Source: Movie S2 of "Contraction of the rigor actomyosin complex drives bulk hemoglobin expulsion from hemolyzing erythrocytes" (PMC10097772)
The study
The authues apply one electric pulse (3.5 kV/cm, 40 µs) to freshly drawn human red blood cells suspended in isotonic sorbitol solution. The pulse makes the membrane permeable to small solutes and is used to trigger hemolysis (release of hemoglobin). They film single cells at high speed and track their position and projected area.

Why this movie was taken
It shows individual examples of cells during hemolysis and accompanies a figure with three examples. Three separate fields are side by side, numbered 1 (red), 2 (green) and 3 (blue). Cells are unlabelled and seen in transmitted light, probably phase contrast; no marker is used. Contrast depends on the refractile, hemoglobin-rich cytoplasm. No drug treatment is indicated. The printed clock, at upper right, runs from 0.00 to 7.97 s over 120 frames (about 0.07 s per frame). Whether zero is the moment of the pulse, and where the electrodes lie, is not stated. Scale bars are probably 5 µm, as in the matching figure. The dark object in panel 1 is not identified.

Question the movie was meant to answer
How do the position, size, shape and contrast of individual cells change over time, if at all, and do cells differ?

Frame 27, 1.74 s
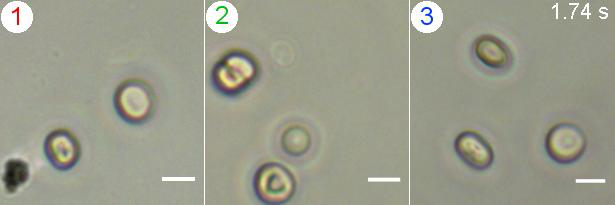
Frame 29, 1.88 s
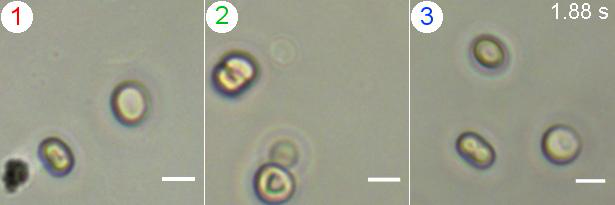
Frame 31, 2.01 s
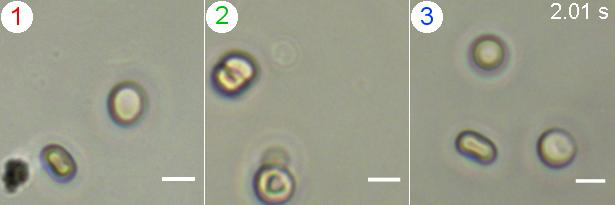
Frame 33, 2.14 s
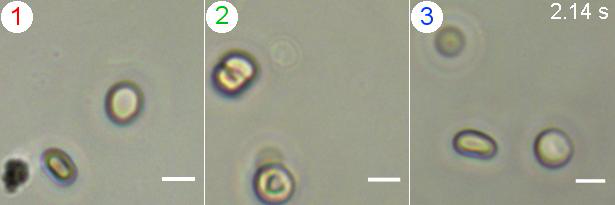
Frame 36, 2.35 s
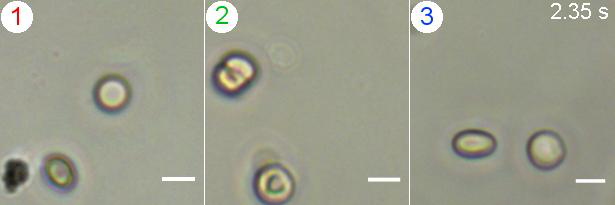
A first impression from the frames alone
The last rounding is abrupt and comes just before or together with the burst of motion in several cells. Seen: these cells stay visibly oval for 1-2 s. Their outline then becomes circular within about 0.1-0.3 s, and the jump or leak follows within a few frames. Established: at fixed membrane area, the missing volume scales with the square of the remaining elongation, so steady water entry should make shape change fastest just before a sphere. Inference: rounding may act as a countdown to rupture even though inflow stays constant. One point fits poorly. If the panel 3 oval (about 7.2 x 5.5 µm) is an oblate disc, an ellipsoid of those axes holds slightly more than the final 6.4 µm sphere. A residual dimple, measurement error or a leak that has already begun could explain this, so rounding could also be partly a consequence of membrane failure.

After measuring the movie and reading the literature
Electroporated red cells burst on becoming round
In four of four visibly oval, electroporated red blood cells in one movie, the outline became circular within about one video frame of the start of the burst (three shot off, one faded while drifting), as expected if cells swell until their membrane has no slack left.

Three tests that the full claim needs are missing or undecided: cell volume was not measured, the predicted shape law was not confirmed, and no other movie could repeat it. What follows concerns six cells in one movie.

A red cell has more membrane than it needs to wrap its contents. If water keeps entering, it must become a sphere just when the slack is used up, and further filling stretches the membrane until a hole opens. The first reader noticed that oval cells became circular just before they shot away.

In four of four visibly oval cells this timing is real. Three reach an axis ratio of 1.05 or less on the last frame before the jump, when speed rises from about 2 to 33-62 µm/s in one 67 ms step. The fourth, the panel 3 oval, goes from 1.79 to 1.03 and starts to fade on that frame. A fifth cell, seen face-on, shrinks in diameter before its jump, which fits; the sixth is round for too long to inform.

Several measurements limit the claim. Rounding is quick (0.1-0.3 s) in three cells but gradual over 0.6 s in the panel 3 oval, which drifts instead of jumping and is struck by a neighbour during its last step. A round outline by itself is no countdown: two cells look round about twelve frames before their jump, because a disc seen face-on is also round. One cell, panel 3 upper, loses a fifth of its rim contrast while it rounds, so an early leak is not excluded there, and its rim long axis hardly changes.

Tipping alone is unlikely, since outer long axes shrink in all four cells. Rounding as a result of hemoglobin loss is unlikely in the other three, where contrast holds until the outline is nearly or fully circular. The first reader's volume paradox came from assuming a flattened disc; three unequal axes with fixed area fit with volume rising, but that assumes what it would need to prove. The same estimate suggests inflow slowing, not constant, and the squared-elongation law wins or loses depending on the contour.

The paper already says that cells swell to spherocytes and burst suddenly at a critical volume. It does not plot axis ratios or the delay. Swelling to the sphere is therefore the best explanation (about 0.8) and ordinary; what remains is a per-cell timing in four cells, and an untested hint that lysis may need less than the 3-4% strain assumed.

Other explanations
1. Rounding is a consequence of membrane failure or leak (about 0.1). Against: rim contrast in P3 oval is flat (52-55) while the ratio goes from 1.79 to 1.09; P1 lower is flat (54-57) and P1 upper does not fall (58-64). For: P3 upper falls from 55 to 44 over frames 28-31, before its jump, which could also be focus or geometry. P3 right dips from 51 to 46 and recovers to 52 before its jump. A leak of water and salts without hemoglobin would be invisible.
2. Discs simply tip (about 0.04 as the whole account of the last phase). Cells do rotate earlier: P3 oval keeps a 7 µm rim long axis while the short axis falls from 6.5 to about 4 µm. In the last phase outer long axes shrink in 4 of 4, but the rim fit of P3 upper does not show it.
3. Active cortical contraction rounds the cell (about 0.06): not tested, because volume was not measured.
4. The neighbour's impact rounds the P3 oval: rejected as the main cause, since the ratio fell from 1.79 to 1.21 before contact at frame 42; it may affect the last step and the drift.

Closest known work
PMC10097772 (source; opened, most of it read) is the nearest: the same cells and the same sequence of swelling, spherocyte, burst and jet. Left over is only the per-cell timing of the last rounding. It cites Zade-Oppen 1998, Lieber and Steck 1989 and Marsden 1981 on hemolytic jets and holes (not opened). PMC8778525 (opened for a term search only, no matching passage): its abstract links swelling with hemolysis under alpha-hemolysin, measured on bulk samples, not single-cell shape. PMC2659444 (abstract only): model of infected red cells swelling to lysis. PMC8121316 (abstract only): osmotic tension and electroporation rupture of lipid vesicles. Searches in checks found no paper timing single-cell sphering against lysis; they cover only open titles and abstracts.

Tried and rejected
An earlier count of five of five jumping cells was narrowed to four of four visibly oval cells, because P2 upper and P3 right are nearly round throughout. Linear fits of e, e2 and reduced volume and free power laws depend on contour and cell. Oblate model of the P3 oval: apparent area falls from 120 to 107 µm2 and volume from 115 to 104 µm3 (rim, frames 36 to 44); prolate: area rises from 86 to 105; the three-axis model conserves area by construction. S1 alignment underpowered or failed; S4 too noisy. The track of the touching P3 cells (frames 42-43) was discarded and refitted with the contact sector masked.

